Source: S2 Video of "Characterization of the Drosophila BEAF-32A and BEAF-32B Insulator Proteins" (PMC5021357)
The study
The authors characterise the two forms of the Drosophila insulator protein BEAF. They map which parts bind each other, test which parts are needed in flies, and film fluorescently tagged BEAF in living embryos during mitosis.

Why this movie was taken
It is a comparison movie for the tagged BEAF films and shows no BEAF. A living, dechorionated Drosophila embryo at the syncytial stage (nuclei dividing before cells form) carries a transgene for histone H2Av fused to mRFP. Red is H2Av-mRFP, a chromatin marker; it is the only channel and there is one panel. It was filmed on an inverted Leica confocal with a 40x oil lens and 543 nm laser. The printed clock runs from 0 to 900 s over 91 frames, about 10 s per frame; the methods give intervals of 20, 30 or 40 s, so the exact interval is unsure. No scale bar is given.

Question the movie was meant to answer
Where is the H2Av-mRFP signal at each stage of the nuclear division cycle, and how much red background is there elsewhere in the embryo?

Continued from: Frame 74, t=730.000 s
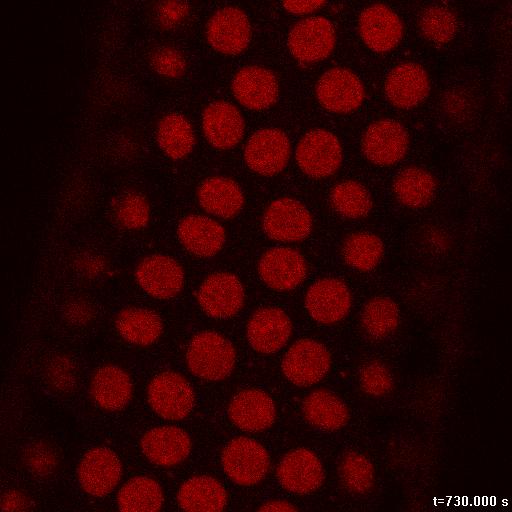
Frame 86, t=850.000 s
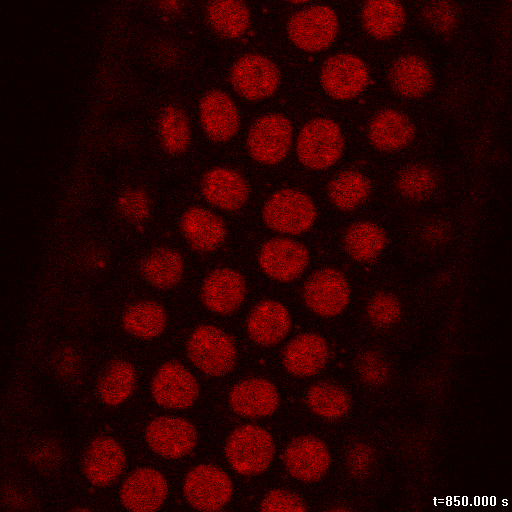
The nuclei are probably in late interphase, perhaps with the first chromatin compaction for the next mitosis. H2Av-mRFP coarsens gradually through the interval and is visibly patchy in many of them by about 810 s: small brighter patches, often near the nuclear edge, alternate with dim spots, including one near the centre of a mid-field nucleus by 830-850 s. The patches hold their places from one frame to the next, so they are real chromatin structure, not noise. Because nuclei at both ends change together, this suits rising Cdk1 activity and early condensation better than the isolated patch at 640 s did. It is still finer than the opening mottle, with no threads, so prophase is not established; slow heterochromatin formation in a longer interphase could also do this, and the dim spots could be chromatin gaps or nucleoli.

The return movement dies away and nearly stops by 810 s, with its gradient along the embryo gone. The recoil has therefore probably run out. Central nuclei keep roughly the same size, while flank nuclei dim and narrow on both sides, more likely because the optical section has shifted than because they are shrinking. Cytoplasmic haze levels off at its lowest, with scattered puncta.

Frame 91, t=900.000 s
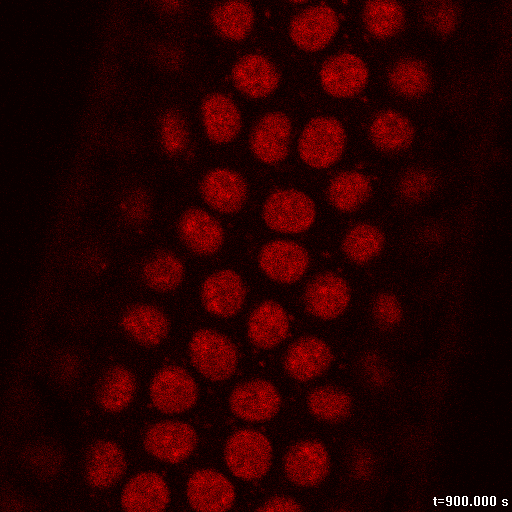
The embryo ends the film in late interphase, still short of a clear prophase. H2Av-mRFP continues to coarsen steadily, reaching roughly 60% of the opening mottle's contrast, with bright patches and dim spots that persist between frames but no threads. In another H2Av-mRFP embryo from this study, similar coarsening came a minute or so before prophase, so condensation may be starting. A longer interphase that is building compact chromatin would fit too. Clear nuclei hold their size. One of the close mid-field pair narrows and gains a slight dent, probably from local cytoskeletal pressure or tilting.

Nuclei at the earlier-dividing end shift slightly outward while those at the other barely move, lengthening the array by about 1%, so recoil has ended and weak cytoplasmic flow is likelier.

The daughters have spent about 9 minutes since telophase without a new prophase. In other embryos S phase lengthens from about 7 minutes in cycle 10 to 15 in cycle 13 (PMC7608951), so they are probably in cycle 12 or 13 and need not be delayed. Most H2Av-mRFP has stayed on chromatin throughout, with faint cytoplasmic haze, now lower than in mitosis, and a few puncta.

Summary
The embryo's nuclei share one cytoplasm, so cell-cycle regulators, presumably led by cyclin-Cdk1, drive them through division almost together. H2Av-mRFP, held in nucleosomes, shows chromatin changing form. The film opens in prophase; mottled chromatin condensed into threads by 20-40 s and plates by about 60-70 s. Metaphase lasted until about 240 s, much as in another embryo of this study. Sisters then parted, 250-310 s, with slight regional delays suggesting a mitotic wave. Arms gathered into compact telophase sets by 360-370 s. From about 400 s, daughter nuclei rounded, swelled and decondensed, probably through import across resealed envelopes, roughly doubling in area by 530 s, then growing slowly. Interphase continued to 900 s, with chromatin coarsening steadily from about 700 s but no clear new prophase. The nuclear array drifted along the embryo in prometaphase (about 40-220 s), moved the opposite way much further and stretched in anaphase and telophase, reversed around 460-480 s, and shortened again until recoil faded by about 810 s. All durations depend on the uncertain clock.

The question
Most H2Av-mRFP stays on chromatin at every stage seen: prophase mottle (0 s), metaphase plates (110-230 s), separating chromatids (280-330 s), packed telophase sets (360-400 s) and evenly filled interphase nuclei (600 s). It is brightest when chromatin is compact and dimmer once nuclei swell. Background elsewhere is low but not constant: a diffuse cytoplasmic haze rises by about a fifth as nuclear territories break up (0-50 s), stays level to about 510 s, then falls by about a third by 810 s, when it is roughly a tenth of the nuclear signal as displayed. This fits a small unbound pool that leaves at mitosis and is imported in interphase. There is also a weak glow along the embryo edge, and small puncta, densest at 0 s. The movie answers localisation clearly, for one division without a clear second prophase. It answers background only partly: display settings and focus matter, and no embryo lacking mRFP separates H2Av from autofluorescence.

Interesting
First, nuclei moved along the embryo twice, one way after metaphase began and the other way after anaphase began, then came back about two-thirds of the second excursion. Collective shifts after both onsets are known in other fly embryos (PMC3813724). Elastic cortical recoil or cytoplasmic flow could explain the return. I am confident of the movement, less so of the cause. Tracking nuclei with labelled actin and yolk, then perturbing actin or myosin, would test this.

Second, the late-interphase daughters at 900 s look roughly 15% narrower than the prophase nuclei at 0 s. A fixed pool of import factors or membrane shared among more nuclei could limit size, but the stages and focus differ. Confidence is moderate; stage-matched 3D volumes across cycles, with import factors altered, would test it.

Third, the cytoplasmic H2Av pool seems to breathe with the cycle. As the haze fell between 530 and 740 s, the signal within sectioned nuclei grew by about a fifth, suggesting import. Two other H2Av films from this study also show haze rising at nuclear breakdown and falling in interphase. Puncta thinned during prometaphase and metaphase and stayed sparse; they may be H2Av-carrying lipid droplets, which exchange histone with the cytoplasm in other embryos (PMC6089599). Confidence is moderate for the haze and low for the puncta, because focus could hide them. A droplet dye, z-stacks, an unlabelled control and embryos lacking the droplet anchor Jabba would help.

